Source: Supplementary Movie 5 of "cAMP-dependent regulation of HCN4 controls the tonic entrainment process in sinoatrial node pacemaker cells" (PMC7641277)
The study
The authors use a knockin mouse line, HCN4FEA, whose HCN4 pacemaker channels cannot respond to cAMP, to ask what cAMP regulation of HCN4 does in the sinoatrial node (SAN), the pacemaker tissue of the heart.

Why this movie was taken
It is part of the calcium imaging of pacemaker cells within intact tissue; wild-type SANs were filmed in the same way for comparison. This is a whole-mount SAN explant from a 12-week-old female HCN4FEA mouse, loaded with the calcium dye Fluo-4 AM (green, brighter when intracellular calcium rises). Blebbistatin was added to stop contraction, and the tissue was kept at 28 °C. It was filmed on a laser scanning confocal microscope with a 20x water lens. The methods give 28 frames/s and 10 s per recording, but whether the file plays in real time is not stated. There is one image strip at the top of the frame; the area below is black. No clock, scale bar or labels are visible in the frames supplied.

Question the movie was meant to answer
What do calcium signals in this mutant SAN tissue look like, where do they occur, and how do they change over time?

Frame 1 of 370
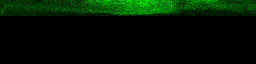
The sinoatrial node is a network of small, electrically coupled pacemaker cells. In each one, HCN4 channels open as the membrane repolarises and carry an inward current that helps drive it toward the next action potential. The action potential admits calcium through L-type channels, ryanodine receptors release more from the sarcoplasmic reticulum, and SERCA and the sodium-calcium exchanger then clear it. The exchanger's inward current also feeds back on diastolic depolarisation. Normally cAMP binds HCN4 and shifts its opening to less negative voltages. HCN4FEA channels should still open on hyperpolarisation but lack that shift, so the movie asks whether these cells still produce regular, tissue-wide calcium transients or something more local, sporadic or absent. Blebbistatin blocks myosin, so Fluo-4 changes should mostly reflect calcium rather than contraction.

At this moment, Fluo-4 is clearly brighter along one elongated central stretch of tissue than in its flanks, probably one or a few spindle-shaped cells lying along the strip, though no cell borders are resolved. That stretch may be in a calcium transient, or may simply hold more dye or lie better in focus; one frame cannot decide. The fine speckle in the close-up is at the level of detector noise and should not be read as calcium sparks.

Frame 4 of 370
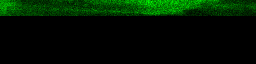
A calcium wave is probably travelling along the central stretch of tissue. Fluo-4 fades at its rear while the bright zone extends forward along the same axis, so calcium is being cleared behind, presumably by SERCA and the sodium-calcium exchanger, as release recruits sarcoplasmic reticulum further ahead. The dark gap beside it shifts far less, so tissue movement alone is unlikely to explain this. That answers the first note's doubt: at least part of this brightness is a live calcium signal, not just uneven dye or focus. An action potential normally raises calcium almost at once along a pacemaker cell. A front still creeping over several frames fits regenerative calcium-induced release better, though staggered activity in overlapping cells is possible.

A separate site at the far end of the strip begins to rise, faintly at first and then clearly, while the tissue between stays dim. Calcium release here is therefore local and not synchronous; whether this second signal will travel is not yet clear.

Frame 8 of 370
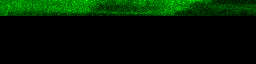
The second calcium release site has become an active zone that spreads, which settles whether it would grow. Fluo-4 rises first at the very end of the strip. After a pause of one to two frames, a long stretch beyond it rises almost at once, and only then does a front creep on at a few per cent of the field per frame. The middle step is too abrupt for that same creeping front, so this stretch is probably a cell, or a well-coupled part of the network, recruited electrically or by calcium from outside the plane. The slower advance that follows suits calcium-induced release. The region behind stays bright, so release there still outpaces or balances clearance by SERCA and the exchanger.

Meanwhile the first wave is running down. Its rear keeps dimming and its forward spread has stopped at the oblique boundary with the dark flank, probably a cell edge. That boundary also draws back slightly toward the active tissue, so the cell may still be shortening a little despite blebbistatin. The two active zones are out of phase, with dim tissue between them.

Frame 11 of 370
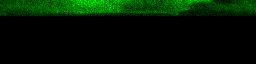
The second calcium wave is now invading the dim gap, so at least the near part of that tissue has sarcoplasmic reticulum ready to release and is not fully refractory. Fluo-4 rises progressively along the gap in the direction the first wave took, in nearly equal steps from frame to frame. Behind the front, the end of the strip where this wave began dims markedly: SERCA and the sodium-calcium exchanger are presumably now outpacing release there. The signal has become a moving band of high calcium with a recovering tail, which brightness drift or a focus change would not readily produce.

The first wave's remnant persists at the oblique boundary without advancing. Beyond the boundary, dimmer tissue begins a calcium rise of its own. It starts at the opposite edge of the field and spreads inward, against the main wave, while the tissue next to the boundary is still dark. It therefore did not leak across from the first wave in this plane, and probably belongs to a neighbouring cell. Membrane voltage is not recorded, so any shared electrical drive stays open.

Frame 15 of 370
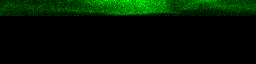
The second calcium wave has carried on through most of the dim gap, so that tissue had recovered enough to release again. Fluo-4 rises in order along the strip at a fairly even pace, and the newly recruited stretch becomes almost as bright as the tissue behind it. This full-strength response supports regenerative release by ryanodine receptors, since calcium simply diffusing forward should weaken with distance. Once the entry stretch has cleared, the rear moves at about the speed of the front, so the active zone keeps roughly the same length: each site stays high for about six frames before clearance wins.

Ahead, the first wave's remnant fades, and a narrow dim zone still separates it from the new front. Beyond the oblique boundary, the fainter opposite wave has kept moving inward at a similar speed. It brightens the far tissue first and the tissue beside the boundary last, which is the reverse of what leakage from the first wave would give. Two fronts are thus closing on the boundary from opposite sides, probably in separate cells.

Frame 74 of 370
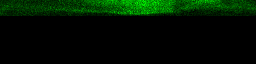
The tissue is still producing the same calcium wave, and the Fluo-4 pattern now nearly matches that at the previous note, with the front slightly further on. Each pass enters at the same edge of the field, lights the first stretch almost at once, advances more steadily through the middle and recurs about every 14 frames. So the release is local but rhythmic, not sporadic, and each new pass enters before the last has faded.

The narrow gap also fills as the front merges with the signal at the oblique boundary, so even this late-releasing tissue recovers every cycle. Beyond the boundary, the fainter opposite wave recurs once per cycle as well, starting about six frames after the main wave enters. Two cells timed by independent stores should drift apart, so holding this delay suggests that they are coupled or share a drive.

A likely timer is SERCA refilling and ryanodine-receptor recovery at a site that may lie outside the view, since the wave first appears at the field's edge. That rhythm could run without action potentials, but regularity alone cannot exclude electrical pacing or show what the HCN4 mutation contributes.

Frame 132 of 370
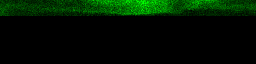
The oscillator has held its state: four more passes have occurred, and the front again sits just short of the oblique boundary, with similar Fluo-4 brightness ahead and behind. Each wave still enters at the same end of the strip, crosses the first stretch fastest and then advances steadily. Release and reuptake therefore seem balanced from cycle to cycle, with no sign of store depletion, rising resting calcium or dye bleaching.

The rhythm would be roughly two per second at 28 frames/s, but 370 frames do not fit a 10 s recording, so that rate is uncertain. If real, it would not separate a self-timed sarcoplasmic reticulum cycle from slow membrane pacing.

The cell end at the oblique boundary also moves: once the wave has arrived it draws back by about 3% of the field's length, then relaxes, probably residual contraction. This movement does not explain the fainter wave beyond the boundary. There, Fluo-4 about doubles, rises within about two frames and spreads many times farther than the tissue shifts, so that tissue has calcium release of its own.

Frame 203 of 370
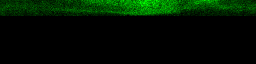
The calcium oscillator is still in the same state: after five more passes at roughly 14-frame intervals, the wave keeps its direction, fast-then-slower advance and Fluo-4 brightness. Store refilling is evidently still keeping pace with release, without visible failed or alternating waves.

This cycle also shows the local time course. Tissue just before the oblique boundary stays bright for about six frames, dims over about the next five, then brightens within two or three as the next front arrives. Rapid regenerative release followed by slower clearance, presumably through SERCA and the sodium-calcium exchanger, fits this asymmetry. The dim recovery zone itself travels ahead of each front, so cells along the path are out of phase rather than rising together as one beat.

Beyond the boundary, the opposite wave still follows each main wave by the same delay. In rat trabeculae, calcium waves in neighbouring myocytes can become synchronised [PMC6062622], so such locking shows coupling or a common drive without proving that these cells fire action potentials.

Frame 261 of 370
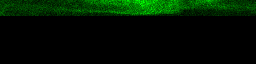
The calcium oscillator remains stable. Four more passes have brought the front back to the oblique boundary with a similar Fluo-4 distribution, so release and reuptake still balance, with no obvious rise in resting calcium or loss of dye signal.

This cycle refines the fast first stretch. Fluo-4 brightens at the field's edge and, about a frame later, along most of the first stretch at once, with a patch farther along slightly ahead of the tissue between; a frame after that they join. A single smooth front would not do this, so two cells, or two parts of a network, may be recruited nearly together, perhaps electrically or by calcium arriving from outside the plane. Beyond them the front advances steadily over about ten frames, which still suits regenerative calcium-induced release.

The cell end at the oblique boundary again draws back after the wave reaches it and relaxes as calcium falls, consistent with residual, locally triggered contraction despite blebbistatin. How far HCN4 current sets this rhythm remains untested here.

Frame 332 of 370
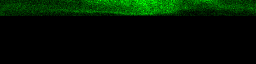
The calcium oscillator is unchanged: five more passes, averaging close to 14 frames each, have returned the front to just short of the oblique boundary with similar Fluo-4 brightness. Release and store refilling therefore remain matched, with no missed beats.

The latest cycle shows two ways of recruiting tissue. Calcium rises across the first stretch within about three frames, then the front takes about ten more to cover a slightly longer distance, at a fairly even pace that eases only over the last few frames before the boundary. The final slowing may reflect local properties, such as weaker coupling, sparser ryanodine-receptor clusters, slower store recovery or cells running obliquely to the imaging plane. It need not mean shorter rest, since every site releases once per cycle. The even, slow advance favours calcium-induced release in the later stretch, but slow, staggered electrical recruitment remains possible without voltage recordings.

The fainter wave beyond the boundary keeps its reverse direction and its delay, so the two stay locked.

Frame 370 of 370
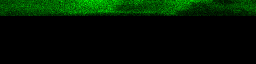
The calcium oscillator is unchanged to the end. In not quite three cycles the wave has moved on to an earlier phase of its path, with the front now in mid-strip and the previous pass still fading at the oblique boundary. Fluo-4 brightness again matches the state 14 frames earlier, so store refilling still keeps pace with release.

After the abrupt first stretch the front creeps, seems to quicken through the middle, then slows near the boundary. This patchy speed suggests local differences in release-site density, store load or cell-to-cell coupling, though the front is noisy.

Overall, this mutant tissue shows rhythmic travelling calcium waves rather than one synchronous rise: a strong one running to the boundary and a fainter one running toward it from the other side, locked to the same rhythm. Release from the sarcoplasmic reticulum can recur without action potentials, as in sinoatrial cells lacking the sodium-calcium exchanger [PMC3836769], so these cells are possibly not firing. Evidently this rhythm does not require cAMP binding to HCN4, but only voltage recordings, beside wild-type tissue, could show what losing that binding changes.

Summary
Pacemaker cells of this HCN4FEA node run a steady calcium oscillator. Calcium rises within about two frames at each site, probably through ryanodine receptors, then clears over about five, presumably through SERCA and the sodium-calcium exchanger. The main wave travels from the field's edge to an oblique boundary, probably a cell end. One pass takes about as long as the interval between passes, so a new wave enters while the last is fading (frames 11 and 370). A fainter wave runs the other way beyond the boundary, from the opposite edge inward, starting about six frames after each main wave enters. The entry edge shows 26 rises, 14.4 frames apart (standard deviation 0.2), with none missed and little change in strength. That is about 2 per second at 28 frames/s, although this timing is uncertain because 370 frames do not fit 10 s. Release and store refilling thus stayed balanced, with no sign of lasting calcium overload, store depletion or a switch between active and silent states.

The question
Partly answered. Calcium signals in this mutant tissue are rhythmic travelling waves, confined at any moment to part of the path. They enter at one edge, cross the first stretch abruptly, advance more slowly through the middle and fade near the oblique boundary (frames 1 to 15), repeating to frame 370. The authors describe them as waves running from one end of the cell to the other. In their wild-type Movie 1, calcium instead rises across the whole field within about one frame. The contrast is not absolute: mutant Movies 2 and 4 also contain field-wide transients. The slow advance suggests calcium-induced release, possibly in cells that are not firing. The same group reports more pronounced non-firing in isolated HCN4FEA cells, and non-firing cells within the intact node [PMC8191466]. Voltage was not recorded here, and one strip cannot show how common this behaviour is.

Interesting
First, the two opposite waves keep the same delay over all 26 cycles, to within about half a frame and without drift. Independent store cycles should drift apart, so the cells are probably coupled or share a drive outside the view. Waves in neighbouring rat myocytes can synchronise [PMC6062622], so this does not prove firing. I am confident of the locking, not its cause. Voltage and calcium imaging of a wider field, with a gap-junction blocker, HCN block or ryanodine, would test it.

Second, most of the entry stretch brightens almost together, about a frame and a half after the field's edge, and in some cycles a farther patch leads the tissue between (frame 249). This may mean a second coupled cell, or calcium arriving from another plane. I am confident of the near-synchrony, less so of the leading patch. Fast volumetric imaging with membrane labelling would test it.

Third, the cell end at the oblique boundary draws back by about 3% of the field after each wave arrives, then relaxes. Local contraction may survive blebbistatin, and stretch could feed back on release. I am moderately confident of the movement and unsure of any feedback. A calcium-insensitive reference dye and more blebbistatin would test it.

